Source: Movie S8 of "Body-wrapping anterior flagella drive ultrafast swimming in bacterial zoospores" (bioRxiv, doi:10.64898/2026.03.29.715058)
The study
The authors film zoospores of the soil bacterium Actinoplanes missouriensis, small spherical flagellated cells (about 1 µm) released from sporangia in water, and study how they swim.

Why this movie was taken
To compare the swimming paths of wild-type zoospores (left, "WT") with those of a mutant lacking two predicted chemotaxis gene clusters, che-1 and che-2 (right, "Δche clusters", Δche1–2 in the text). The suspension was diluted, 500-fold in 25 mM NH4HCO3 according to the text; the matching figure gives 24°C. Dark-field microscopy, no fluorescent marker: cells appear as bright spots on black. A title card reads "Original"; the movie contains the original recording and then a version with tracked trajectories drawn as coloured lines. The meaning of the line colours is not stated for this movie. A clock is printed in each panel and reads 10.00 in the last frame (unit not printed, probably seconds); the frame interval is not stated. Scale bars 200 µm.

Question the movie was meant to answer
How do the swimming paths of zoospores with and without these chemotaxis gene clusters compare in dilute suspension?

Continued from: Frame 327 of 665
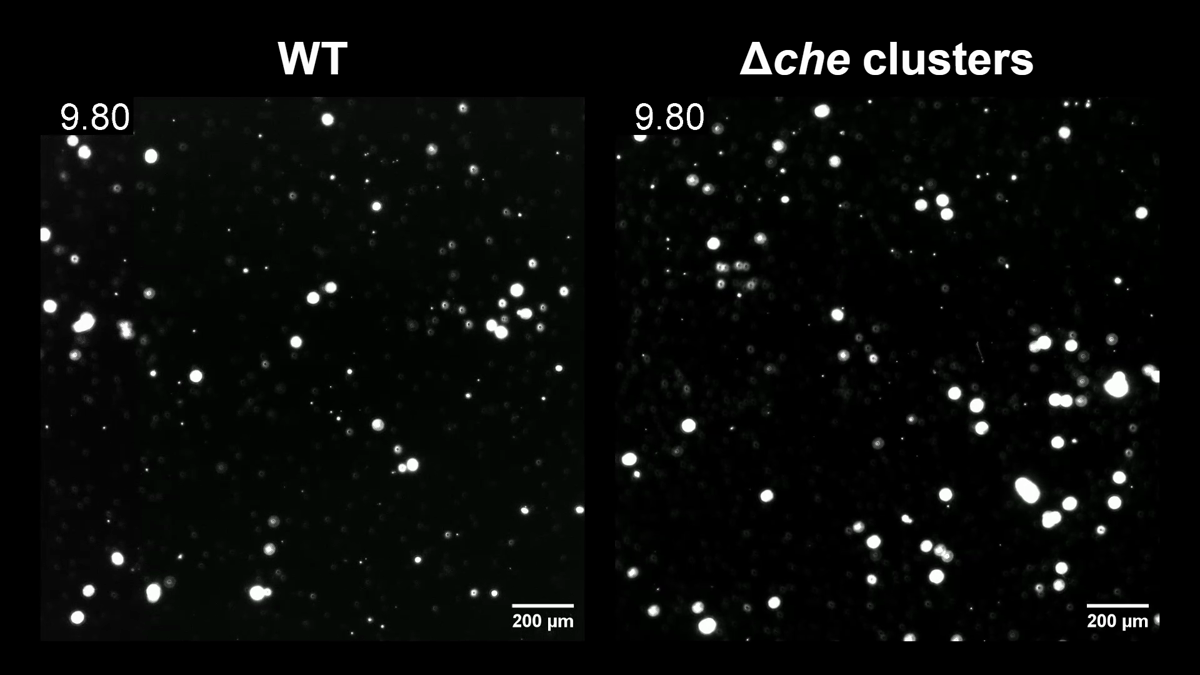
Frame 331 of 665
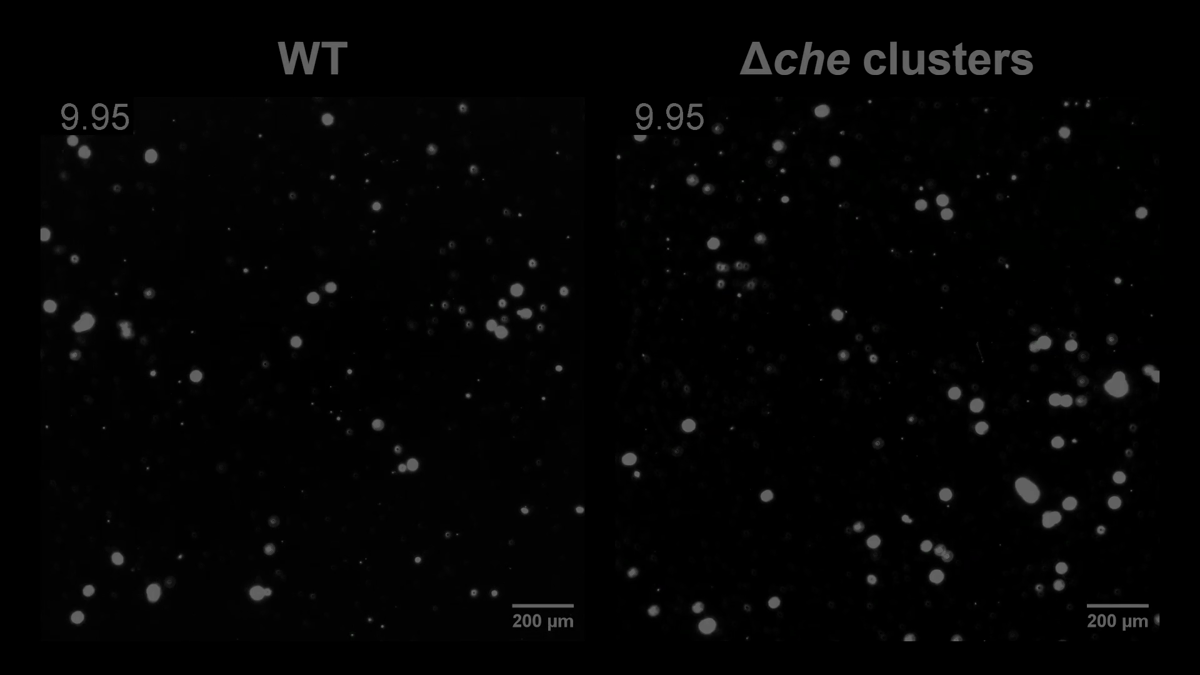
Zoospores of both strains keep swimming as the recording fades out. The fade dims swimmers, fixed cells and clumps alike, so fainter points do not mean that cells have stopped or left the focal plane. Between 9.80 and 9.95, about nine mutant cells still move roughly 13–21 µm, equivalent to 85–140 µm per second if the clock is in seconds. In the wild type, the central cell moves about 10 µm, one left of centre about 8 µm and one at the lower left about 5 µm, while the others barely shift.

In the mutant, the large bodies and the thin filament stay in place, so they are attached or passive and the field as a whole is not drifting. The untracked recording therefore ends with swimming in both strains and with faster cells where the *che* clusters are missing. It gives no full test of whether Che signalling alters turning, because the paths are not drawn.

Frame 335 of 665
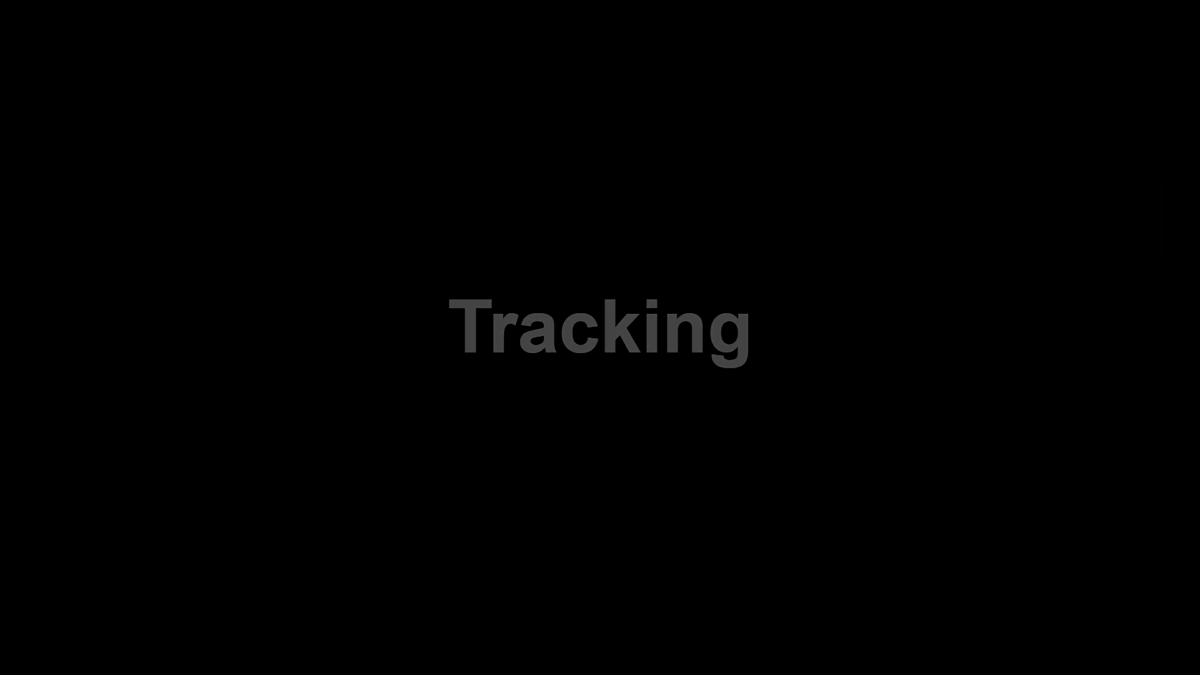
Neither strain's zoospores are in view: the untracked recording has gone to black and the title card for the tracked version is fading in, so this interval adds nothing about their motility.

The tracked version should follow the same cells again, so it would be a clearer reading of the same swimming rather than an independent repeat. Its value is in drawing each cell's successive positions as a path, so that bends, loops and straight runs can be compared between the strains. If Che signalling triggers reorientation in these cells, losing both clusters should change how often or how sharply paths bend. Two limits apply: a path is a flat projection of three-dimensional swimming, so a helical course may look wavy and a climb may look like slowing, and a link that jumps between neighbouring cells can mimic a sharp turn.

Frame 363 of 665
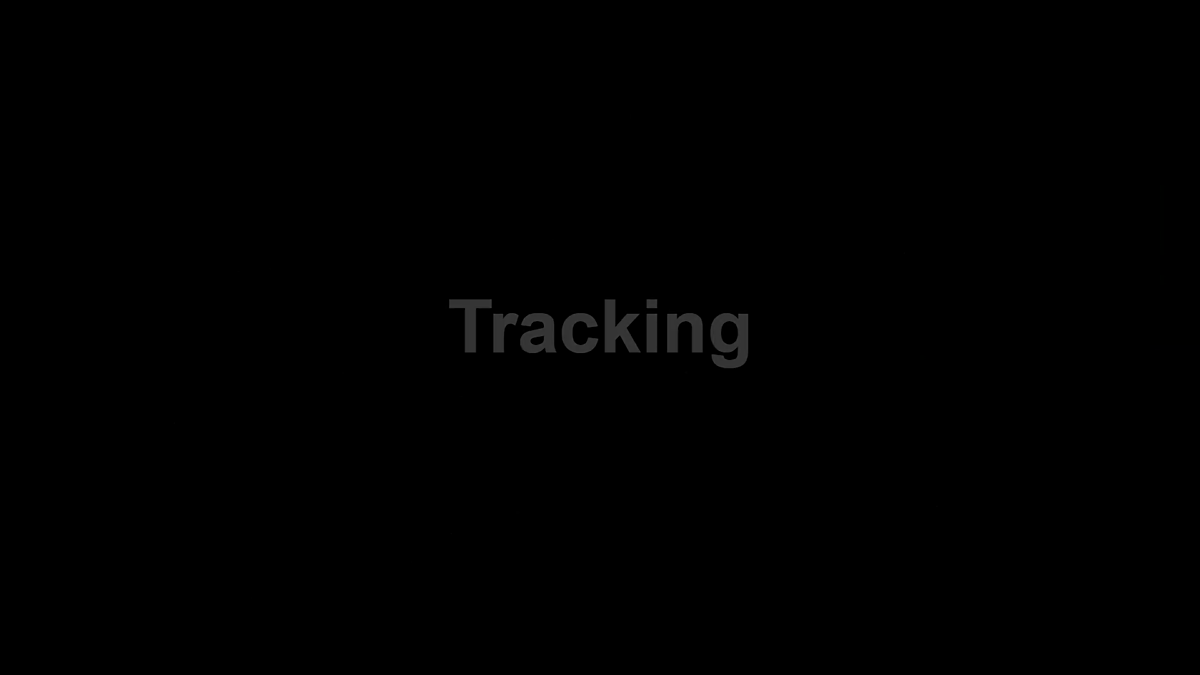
Neither strain's zoospores are in view, because the title card for the tracked version only brightens and fades again, so this interval adds nothing about swimming.

When the paths appear, the direction of any mutant effect cannot be assumed. In *E. coli*, CheY-P promotes the motor rotation that causes tumbles, so cells without Che signalling swim smoothly. In *Bacillus subtilis*, CheY-P promotes smooth running, so cells lacking CheY mostly tumble. Straighter or more tangled paths in the Δ*che* zoospores could therefore both fit a loss of motor control, depending on the default state of this motor. Similar paths would also be informative but less decisive: these clusters might have little effect on turning in uniform buffer, or turning might come mainly from rotational diffusion, the glass surface or uneven pull from the flagella.

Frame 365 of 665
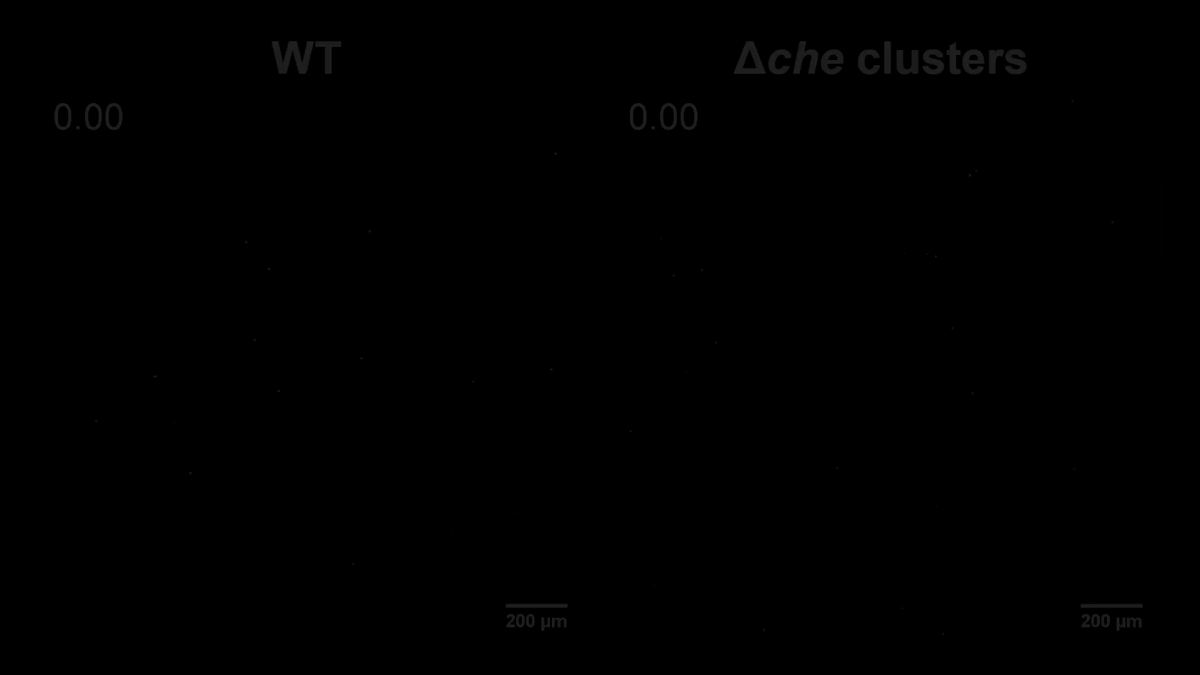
Roughly two dozen candidate zoospores now stand out in each strain as the tracked version opens at clock 0.00. The mutant's large bright bodies, irregular masses and filament are missing, although they should be the easiest objects to see even in this dim fade-in. Stationary background has therefore probably been subtracted, leaving mainly objects that move or flicker during the recording. If so, these points are enriched for swimmers, which the fixed material partly hid from the eye in the untracked version.

The similar numbers agree with the swimming already seen in both strains: losing both *che* clusters does not abolish it, as expected if Che proteins control the flagellar motor rather than power it. The count alone is weak evidence, since filtering may differ between fields and could retain drifting cells. No path has yet been drawn, so this view adds nothing about speed or turning.

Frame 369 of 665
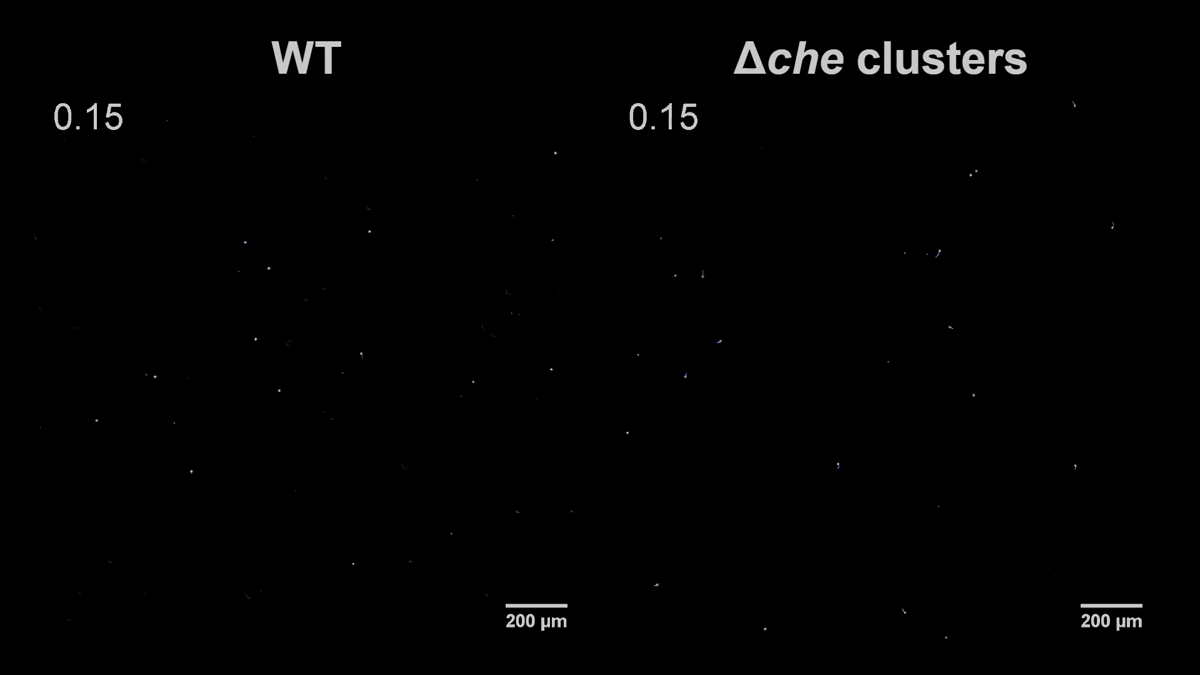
Around ten mutant zoospores now leave short tracks in different directions while nearby points stay put, which confirms that flagellar propulsion survives loss of both *che* clusters. Individual mutant cells advance about 10–22 µm between clock 0.00 and 0.15. If the clock is in seconds, that is roughly 70–150 µm per second, far beyond diffusion, and the scattered headings do not fit uniform flow.

In the wild type, most bright points barely move; one near the centre covers about 15 µm, as far as many mutants, and a few others only a few micrometres. Several faint streaks could be dim or out-of-focus swimmers or residue of fixed objects. These still points weaken my suggestion that the display mainly retains swimmers. This does not show weaker wild-type motility in general, since 0.15 is brief and tracking may pick up cells unevenly. The tracks are too short to compare turning.

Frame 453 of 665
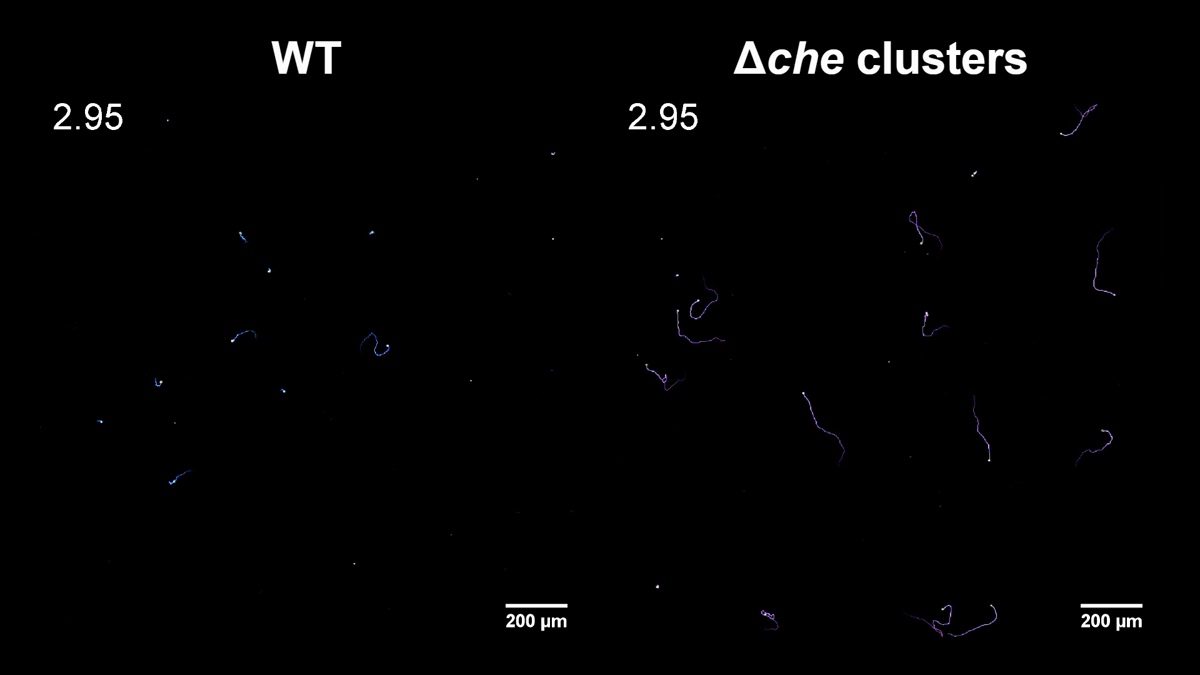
Mutant zoospores keep swimming and turning without *che-1* and *che-2*, so these clusters are not required for every reorientation. About a dozen draw long paths by 2.95: one swims leftward, then bends by nearly a right angle after about 2.05, another closes a loop between 2.05 and 2.50, and a few run with only gentle bends. If the clock is in seconds, most average roughly 60–105 µm per second.

Wild-type tracks are fewer and mostly shorter. One cell near the centre makes a tight S of about 200 µm at roughly 75 µm per second, two travel at a little under 40 µm per second, and others creep at 15–20 or barely progress. The central cell shows that a wild-type motor can drive mutant-like speed, but its path folds back on itself.

I expected speed to be little affected, but the fields differ in it. Che signalling might slow the motor, as the phosphorylated response regulator does in *Sinorhizobium meliloti* (PMC13556227); different time since release, surface attachment or selective tracking could also explain the gap. Turn frequency per distance still needs measuring.

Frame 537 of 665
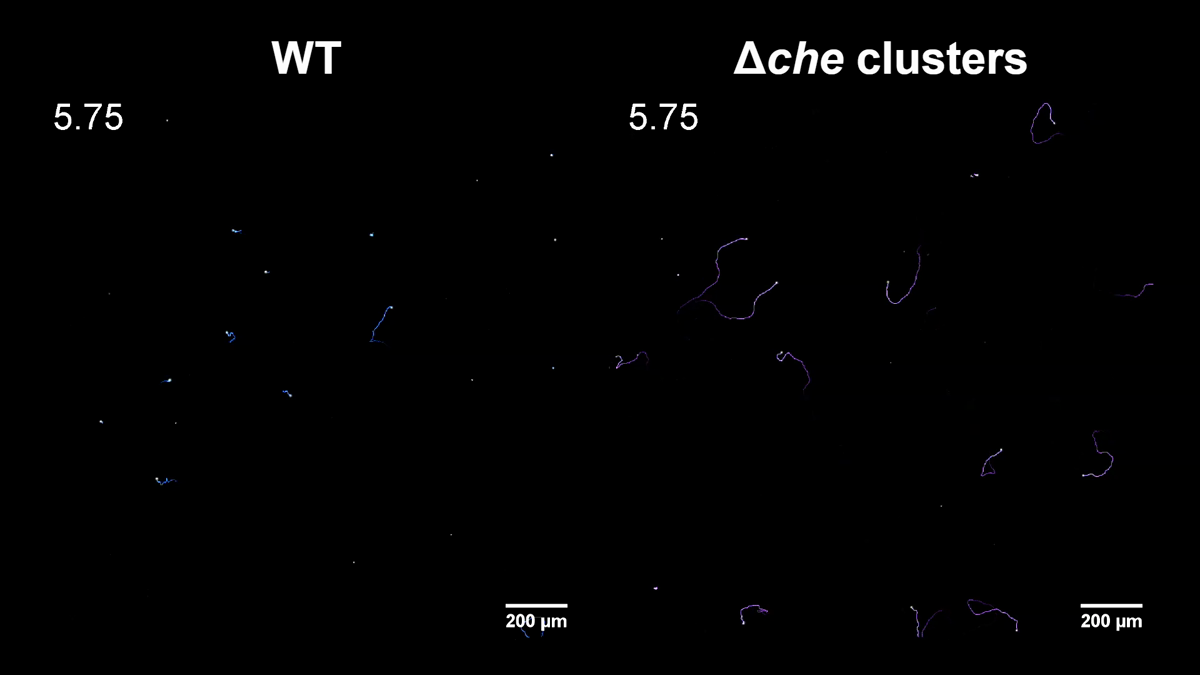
Zoospores lacking *che-1* and *che-2* keep up fast, long runs and still reorient in more than one way. Two cells near the left of the mutant field each cover about 310–340 µm between 2.95 and 5.75, or 110–120 µm per second if the clock is in seconds. Their paths bend broadly, while a third cell, about as fast, makes a U-turn near the end. Two others slow and curl tightly, one almost stopping for a moment, which could reflect uneven flagellar thrust, pausing, or contact with the glass.

In the wild type, the central cell circles in a small loop, then from about 4.35 runs fairly straight for roughly 100 µm at about 75 µm per second. A second wild-type cell enters at the lower edge, curves at about 80–85 µm per second and leaves, so some wild-type cells match the slower mutants. Most others move at 15–35 µm per second and wiggle within tens of micrometres, perhaps turning often or tethered to the glass.

The contrast would fit Che signalling promoting frequent turns, but that remains a guess. Older track segments fade, so short tails reflect recent movement only, and one mutant track simply ends, probably because the cell left focus.

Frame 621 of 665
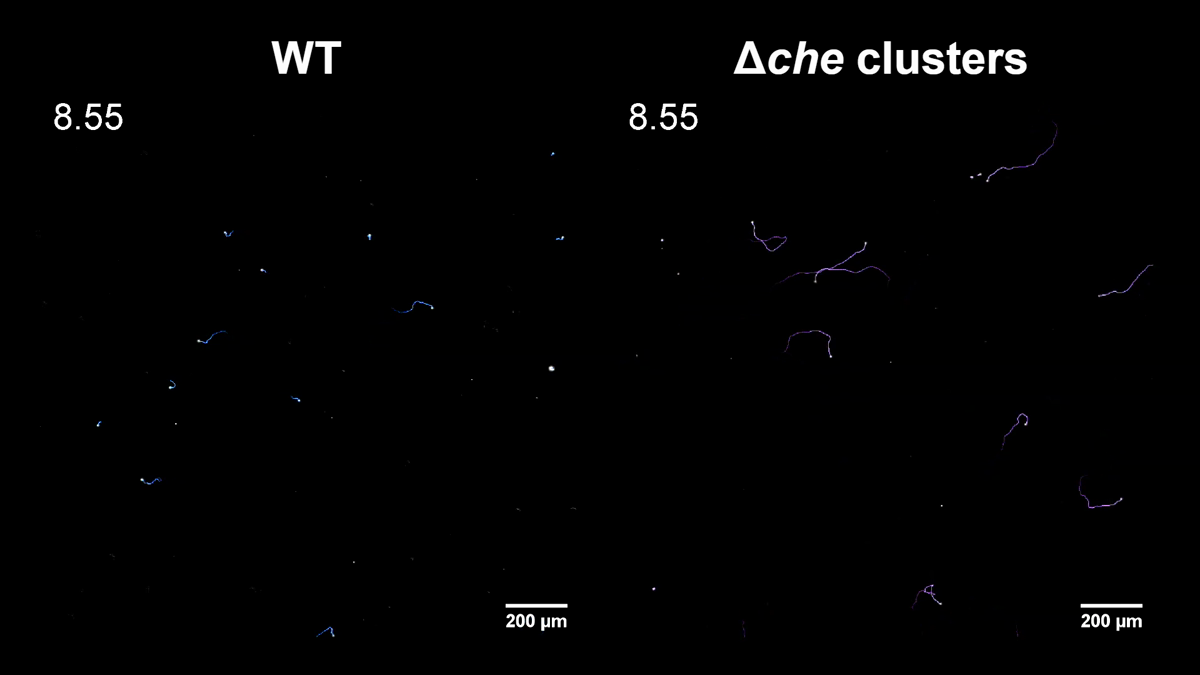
Zoospores lacking the *che* clusters keep exploring far more space per unit time, and reorientation without these clusters continues within their runs. Four followed near the middle left of the mutant field each swim about 250–330 µm between 5.75 and 8.55, roughly 95–120 µm per second if the clock is in seconds. One completes a loop between about 7.15 and 8.10, and two pass in opposite directions near 7.60, which rules out flow as the common cause. Another leaves its tight curl, runs, then turns nearly at right angles, so curling can be a temporary change in thrust or surface contact.

In the wild type, the central cell advances only about 130 µm net along a wavy path, and a left-hand cell that had been wiggling moves off by roughly 95 µm. Tethering, which I suggested earlier, therefore does not explain that cell. A newcomer at the lower edge runs, then turns sharply. Most others stay within tens of micrometres.

Speed along the path already limits wild-type spread: the central cell averages about 57 µm per second and the others 40 or less. Whether a slower motor, brief pauses or turns too quick to resolve set that speed is not shown. The many faint wild-type points appearing together are probably fixed objects left by a slight shift of the field, not new swimmers.

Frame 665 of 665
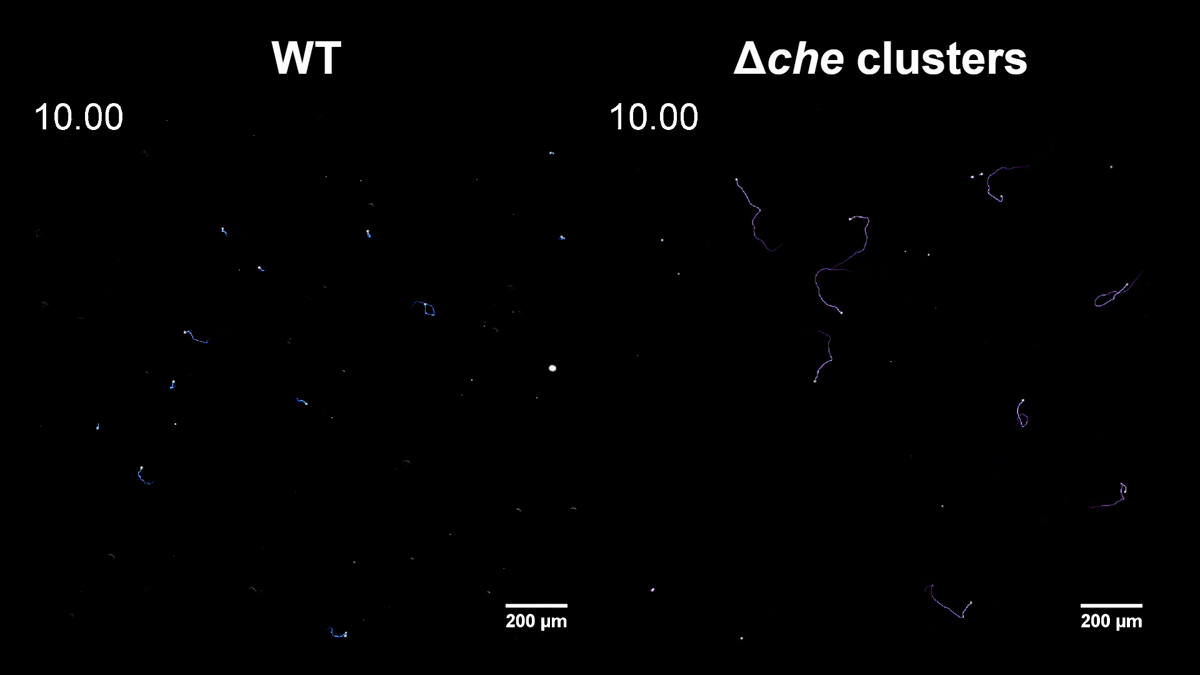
Zoospores lacking *che-1* and *che-2* swim fast to the end, yet still change heading. If the clock is in seconds, three cells near the middle left of the mutant field average roughly 90–115 µm per second. One of them turns nearly at right angles around 9.50, and a cell at the right edge doubles back through a narrow loop. Such sharp turns exceed the gentle bends I would expect from rotational diffusion, so brief motor pauses, uneven flagellar thrust or contact with the glass are more likely.

The central wild-type cell coils through a small loop, ending only about 25 µm from where it was at 8.55 despite a path of roughly 75 µm. For this cell, turning rather than a stalled motor limits spread. Other wild-type cells advance only about 30–50 µm, so lower speed contributes too.

Over the whole recording, wild-type swimmers turn by more than 60° about 1.2 times per 100 µm swum, against about 0.4 in the mutant, but both do so about 0.35 times per second. Loss of the clusters thus goes with faster paths that are straighter per distance, not with loss of turning. Che-dependent slowing or turning could explain this, but one field per strain cannot exclude differences in cell age or attachment.

